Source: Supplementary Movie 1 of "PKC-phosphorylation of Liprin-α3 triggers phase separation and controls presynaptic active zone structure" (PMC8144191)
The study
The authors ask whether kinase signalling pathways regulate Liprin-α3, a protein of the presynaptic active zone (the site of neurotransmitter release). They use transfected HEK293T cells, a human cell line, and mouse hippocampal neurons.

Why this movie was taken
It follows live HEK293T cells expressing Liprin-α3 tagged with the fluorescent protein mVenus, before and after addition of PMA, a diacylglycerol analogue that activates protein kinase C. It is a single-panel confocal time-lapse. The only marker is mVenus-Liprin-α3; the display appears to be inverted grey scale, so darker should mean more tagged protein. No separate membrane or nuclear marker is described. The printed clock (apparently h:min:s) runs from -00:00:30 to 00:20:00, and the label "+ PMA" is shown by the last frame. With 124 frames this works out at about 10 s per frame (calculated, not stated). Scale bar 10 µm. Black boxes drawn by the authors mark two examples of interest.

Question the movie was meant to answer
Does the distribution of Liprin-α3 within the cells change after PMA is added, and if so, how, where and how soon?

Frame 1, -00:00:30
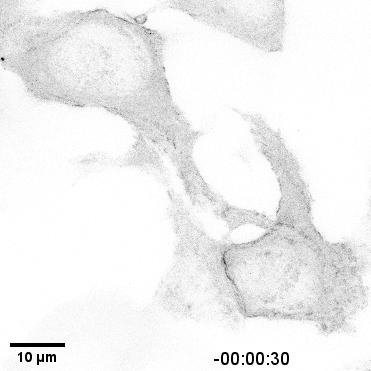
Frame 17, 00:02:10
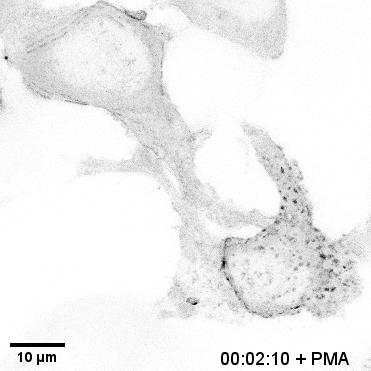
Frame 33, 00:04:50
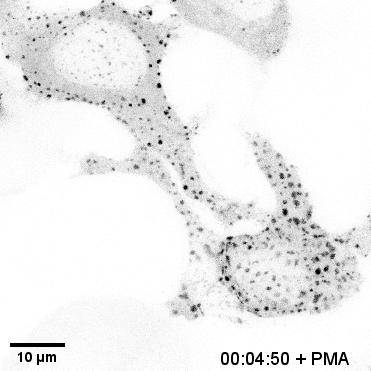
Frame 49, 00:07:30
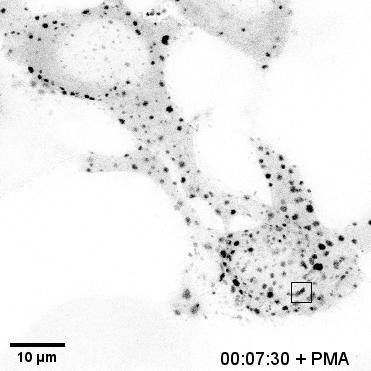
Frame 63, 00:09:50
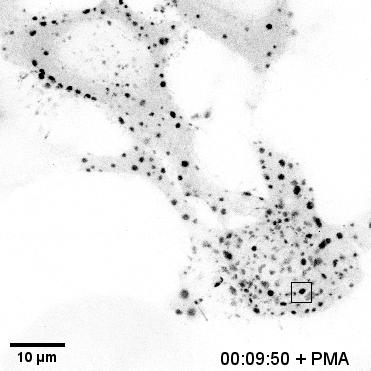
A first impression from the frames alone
Thin linear layers precede beads: possible prewetting of membrane followed by break-up. Before the upper cell shows round clusters, fine lines appear to run along and parallel to its margins, with short curved lines over the probable nucleus around 2:20-3:30; by 4:10 these areas carry rows of discrete puncta. The lower cell's lining shows the same line-to-beads order. Condensing proteins can first enrich as a thin film on a surface and then break into droplets (established physics). Liprin-α3 may therefore assemble on membrane or cortex rather than nucleating in bulk cytosol; that is inference, since membrane folds could also make lines.

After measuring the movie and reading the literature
Synaptic protein droplets form along faint existing lines
In one live cell, faint lines of a tagged synaptic protein, some visible before drug, were replaced within about half a minute by rows of droplets some three and a half minutes after a kinase-activating drug; a neighbouring cell showed no such preference and another gave no clear answer.

The tests that would settle this, a membrane dye, a cytosolic volume marker and a membrane-binding mutant, are not available. What follows is positional evidence from one movie.

Before PMA, mVenus-Liprin-α3 is mostly diffuse but not featureless. Fine lines run along the upper cell's margins, round a ring at its top edge and along the lower cell's contact edge. Most of the first reader's lines therefore pre-date the drug, although thin curves over the nucleus appear or sharpen later.

Around frames 24-28 (3:20-4:00) the upper cell changes: lines give way to rows of puncta. Of 61 beads at frames 26-27, 39 lie within 2 px of a line seen at frames 18-22. Matching for distance from the edge and local brightness predicts 43%, against 64% observed. The ring is the cleanest case. Its mean signal and total stay nearly constant while its minimum falls from 57 to 12 and its maximum rises. That is redistribution round an outline.

The effect does not generalise. In a third cell only 4 of 16 beads lie on lines, which is chance. In the lower cell's lining, 25 of 38 do, but a matched null gives 62%. That cell also forms puncta away from its lining two to three minutes earlier. Even in the upper cell, off-line beads reach half by frame 32.

Prewetting needs more. It predicts that a condensed film appears or thickens first. Thickening is modest and, for one line, close to plain cytosol. The lower-left margin gains material as it beads, and a rod that seemed to split more than tripled its signal. Lines from before PMA do not predict bead positions, probably because the cell moves.

My reading is that, in one cell, existing surface or fold enrichment biases where PKC-driven droplets appear. Folds holding more cytosol remain a strong rival. Fixed cells with mVenus alone look diffuse, and some droplet-free Liprin images show faint edges, which favours enrichment but is unquantified.

I found no account of this in the passages and figures examined. The paper calls Liprin-α3-alone condensates cytosolic and shows this movie too small to see lines. The nearest opened work is TPX2 coating microtubules and beading up; ZO-1 prewetting runs the other way. What is left as new is a line-to-bead order for Liprin-α3, counted in one cell.

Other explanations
1) True prewetting: PMA makes a condensed film that then breaks up. For: ring redistributes without gaining signal; lower-lining contrast rises from 34 to 54 before main beading. Against: lines pre-date PMA, one brightens about as much as cytosol, interior beads come first in the lower cell, 1 of 3 cell regions only. About 0.12.
2) Geometry: lines are folds, overlaps or thin margins holding more cytosol, and beads are trapped or seen edge-on there. For: no membrane or volume marker; phorbol esters cause ruffling (established knowledge); lining effect disappears when edge distance and brightness are matched. Against: in the upper cell the same match leaves an excess (0.64 against 0.43). About 0.35.
3) Cytoskeletal or internal membrane tracks. For: thin curves over the nucleus, parallel lines in cytosol. Against: ring and contact lining. About 0.06.
4) Imaging artefact (drift, refocus, saturation). Against: a check. About 0.02.

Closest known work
Nearest in geometry: PMC6959270 (opened in passages): TPX2 uniformly coats microtubules, then beads up, compared by its authors to a Rayleigh instability; line-to-beads is the same, the surface (microtubule, not cell margins), protein and trigger differ.
PMC11324514 (opened in passages): ZO-1 prewetting at the apical membrane; condensates nucleate, elongate and fuse into a belt, the reverse order.
PMC8144191 (source, opened in passages): same cells; droplets, but no line-to-bead order.
PMC13311821 (opened in passages): Liprin-α review; no film break-up in passages read.
PMC9500383 (opened by keyword, little returned): CASK and Liprin-α condensates.
PMC10203268, PMC8315427, PMC5034239, PMC6753080 (abstracts or openings only): condensate wetting; Liprin-α1/ERC1 at membrane platforms.
Left as new: line-to-bead order for Liprin-α3 in one cell, with PMA as trigger.

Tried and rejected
Generality: third cell at chance, lower lining not above its matched null. Thickening as a prewetting sign: uneven, near control for one line. Conservation along the lower-left margin: band mean rises 46 to 60 by frame 30, so material is added. Gap depletion in fixed bands: drift makes it unusable, and control bands also change. A rod becoming three beads: excess rises from about 1,600 to 5,600, so growth rather than break-up. Pre-PMA lines as predictors: lost through movement. Upper neck: 0.51 against 0.33 uniform (p 0.011), but shifted maximum 0.54. Lower cytosol and arm: early beads overlap short lines (0.65 against 0.42 with frames 4-6), but these are probably beads already forming. First ring fit hit its radius limit and was redone (then 36). One script failed.

